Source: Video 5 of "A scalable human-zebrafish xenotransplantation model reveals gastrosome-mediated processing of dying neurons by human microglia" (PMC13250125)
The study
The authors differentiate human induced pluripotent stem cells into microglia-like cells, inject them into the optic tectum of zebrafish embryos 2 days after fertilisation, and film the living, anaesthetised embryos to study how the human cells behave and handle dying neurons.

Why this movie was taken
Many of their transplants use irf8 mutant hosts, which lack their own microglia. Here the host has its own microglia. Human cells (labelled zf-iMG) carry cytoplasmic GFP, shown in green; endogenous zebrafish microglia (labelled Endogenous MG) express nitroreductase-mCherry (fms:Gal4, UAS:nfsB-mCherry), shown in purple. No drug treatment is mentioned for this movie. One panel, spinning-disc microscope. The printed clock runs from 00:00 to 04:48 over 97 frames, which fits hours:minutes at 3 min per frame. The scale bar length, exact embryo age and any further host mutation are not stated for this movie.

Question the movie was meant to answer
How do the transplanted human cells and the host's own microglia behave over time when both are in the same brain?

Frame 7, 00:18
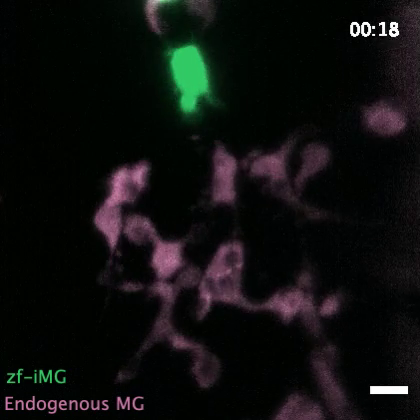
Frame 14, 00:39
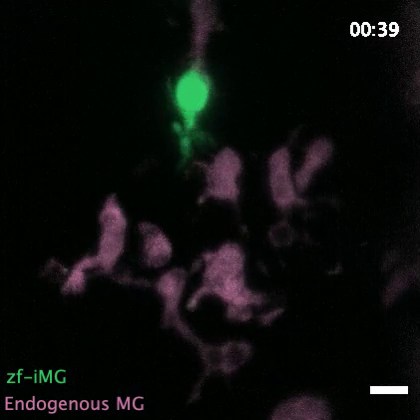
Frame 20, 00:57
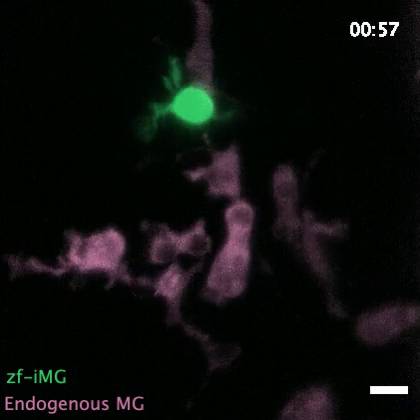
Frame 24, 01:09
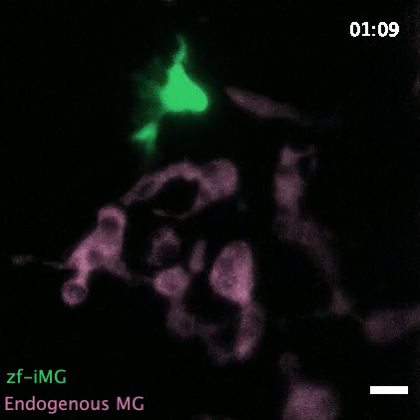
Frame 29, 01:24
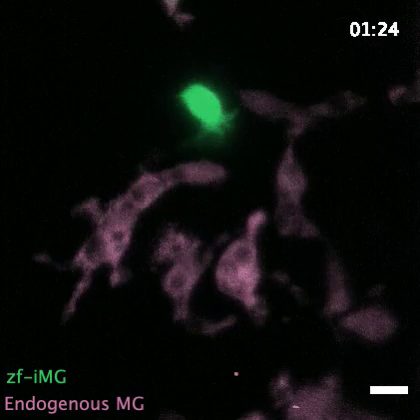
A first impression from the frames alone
Host mCherry wraps the second human cell, that cell leaves view, and a dual-labelled host later appears at the same edge. Seen: by 00:18 host mCherry curves around the second human cell. That human cell leaves view by 00:39. From 01:12 to 01:24 a host at this edge carries real signal in both channels, while equally bright hosts show almost no GFP. The order fits a host taking up part or all of a human cell, which the tracked pair never shows. Inference: engulfment, nibbling, or uptake of GFP debris. Overlap with the second cell still lying just out of plane is the main alternative, and the edge hides most of the event.

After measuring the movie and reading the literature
Fish microglia may hold a human microglia fragment
Once in one film, a process of a fish microglial cell carried a 3 to 4 micrometre spot of the human cells' green label for about 6 to 12 minutes near where a second human cell was last seen; a swallowed fragment is possible, but no swallowing was filmed and an overlapping human process is not excluded.

Transplanted human microglia share this wild-type fish brain with native microglia, and the paper uses the film to say the two coexist. The lead proposes that a host cell wrapped and took up a second human cell at the top edge.

The tests that would decide this, z-planes and a wider field, cannot be run on this projected film, and one test that could be run went against it. Where the green spot sits, host mCherry is higher than beside it in all three measured frames, so nothing looks like a vacuole displacing host cytoplasm.

The three parts of the story stand differently. Wrapping is not shown: at 00:18 two host limbs of unequal brightness flank the lowest sliver of the human cell, then part company. Disappearance is only an exit from view: a human body 4-7 um beyond the edge could go unseen.

The dual-labelled host is real, as one event. Hosts elsewhere show essentially no GFP whatever their brightness. In frames 25-27 one process carries a compact spot 3.0-3.7 um wide, wholly inside its outline, moving with it. GFP beside the process is near background, its outer part is GFP-negative, and in frames 26-27 the peak lies inside the field. Of 47 spot detections away from the tracked cell's body, 5 are at least 95% inside a host, and all 5 are this event.

A small ingested human fragment fits this (0.38). The bulb-like tip of a human process lying over or under the host fits nearly as well (0.35): such tips are common, and human processes do overlap hosts. The only two clean overlaps I could measure were 32% and 20% inside the host, too few to exclude the rival. The spot also dims each frame and a trace reaches the edge. It is about a tenth of a human cell's projected area, so it is not a whole swallowed cell. Neither cell can be followed across the gap, so the order of events is inference.

The source paper does not mention it in the passages and figures I examined. Its still for this experiment is the 00:48 frame, before the event. Similar human-cell numbers with and without host microglia argue against wholesale clearance, and uptake is reported only in the reverse direction. The nearest paper opened shows zebrafish microglia engulfing grafted human HT1080 tumour cells; another found microglia almost never engulf microglial debris in mouse brain. What would be new is only the pairing: host fish microglia taking a fragment of a grafted human microglia, seen once and not proven.

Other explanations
(1) Process of the second or another human cell, from off-field or another plane, over or under the host: about 0.35. For: human and host were in close contact at this edge minutes earlier; human processes end in bulbs that look detached; human process-on-host overlap occurs in frames 11-12; no mCherry dip. Against: the two clean overlaps found were only 32% and 20% inside a host, this one 96-100%; but two is too few to be a strong test.
(2) Light from an intact second human body just off-frame or out of plane: about 0.08. Against: near-background GFP beside the host, peak moving into the field.
(3) Host swelling with human GFP in its cytosol (transfer without a visible vacuole): about 0.07. For: GFP and mCherry peak together. Against: GFP is confined to one part of the process, where free cytosolic GFP should spread.
(4) Autofluorescent cargo or fms-expressing pigment-lineage cell: about 0.05. fms/csf1ra also labels xanthophores (established knowledge; search in a check gave nothing useful). Against: mobile process, no such signal elsewhere.
(5) Removal of the whole second human cell: about 0.04. Against: spot is 8-11% of a human body's projected area; neither cell is tracked across the roughly 45 min gap.
(6) Bleed-through or clipping: about 0.03. Against: equally bright hosts and the same process's outer part are GFP-negative.

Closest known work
Nearest opened: PMC5124743 (passages). Human tumour cells in zebrafish brain with labelled microglia; many HT1080 were engulfed, U87 and U251 contacted but not engulfed. Same: zebrafish microglia taking up xenografted human cells, live, in the tectum. Differs: tumour cells, whole-cell engulfment. Left as new, if real: the grafted cell is a human microglia and only a fragment is taken.
PMC9592609 (passages opened): mouse microglia engulf microglial debris in culture but almost never in vivo, where astrocytes do it. Same topic; other species, no graft, opposite in vivo result, so it counts against the reading.
PMC11126979 (passages opened): transplanted fish macrophages engraft less when host microglia are present; no host uptake of graft in the passages read.
PMC7101330 (not opened): human microglia in mouse brain.
PMC7895829 (not opened): fish innate cells clear some human colorectal xenografts.
No paper on host microglia taking up grafted human microglia was found in checks (titles and abstracts of open papers only).

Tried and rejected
Bleed-through or clipping: rejected, GFP-negative hosts in every mCherry class. Plain halo of a nearby human body as main cause: rejected. GFP in the limbs at frames 4-8 as uptake: rejected, not separable from the adjacent human cell. Frames 11-12 signal as uptake: rejected, a tracked-cell process overlapping. Vacuole test (mCherry dip at the spot): came out against uptake. Repeat later in the film: none at the top edge. Other movies: no host label.

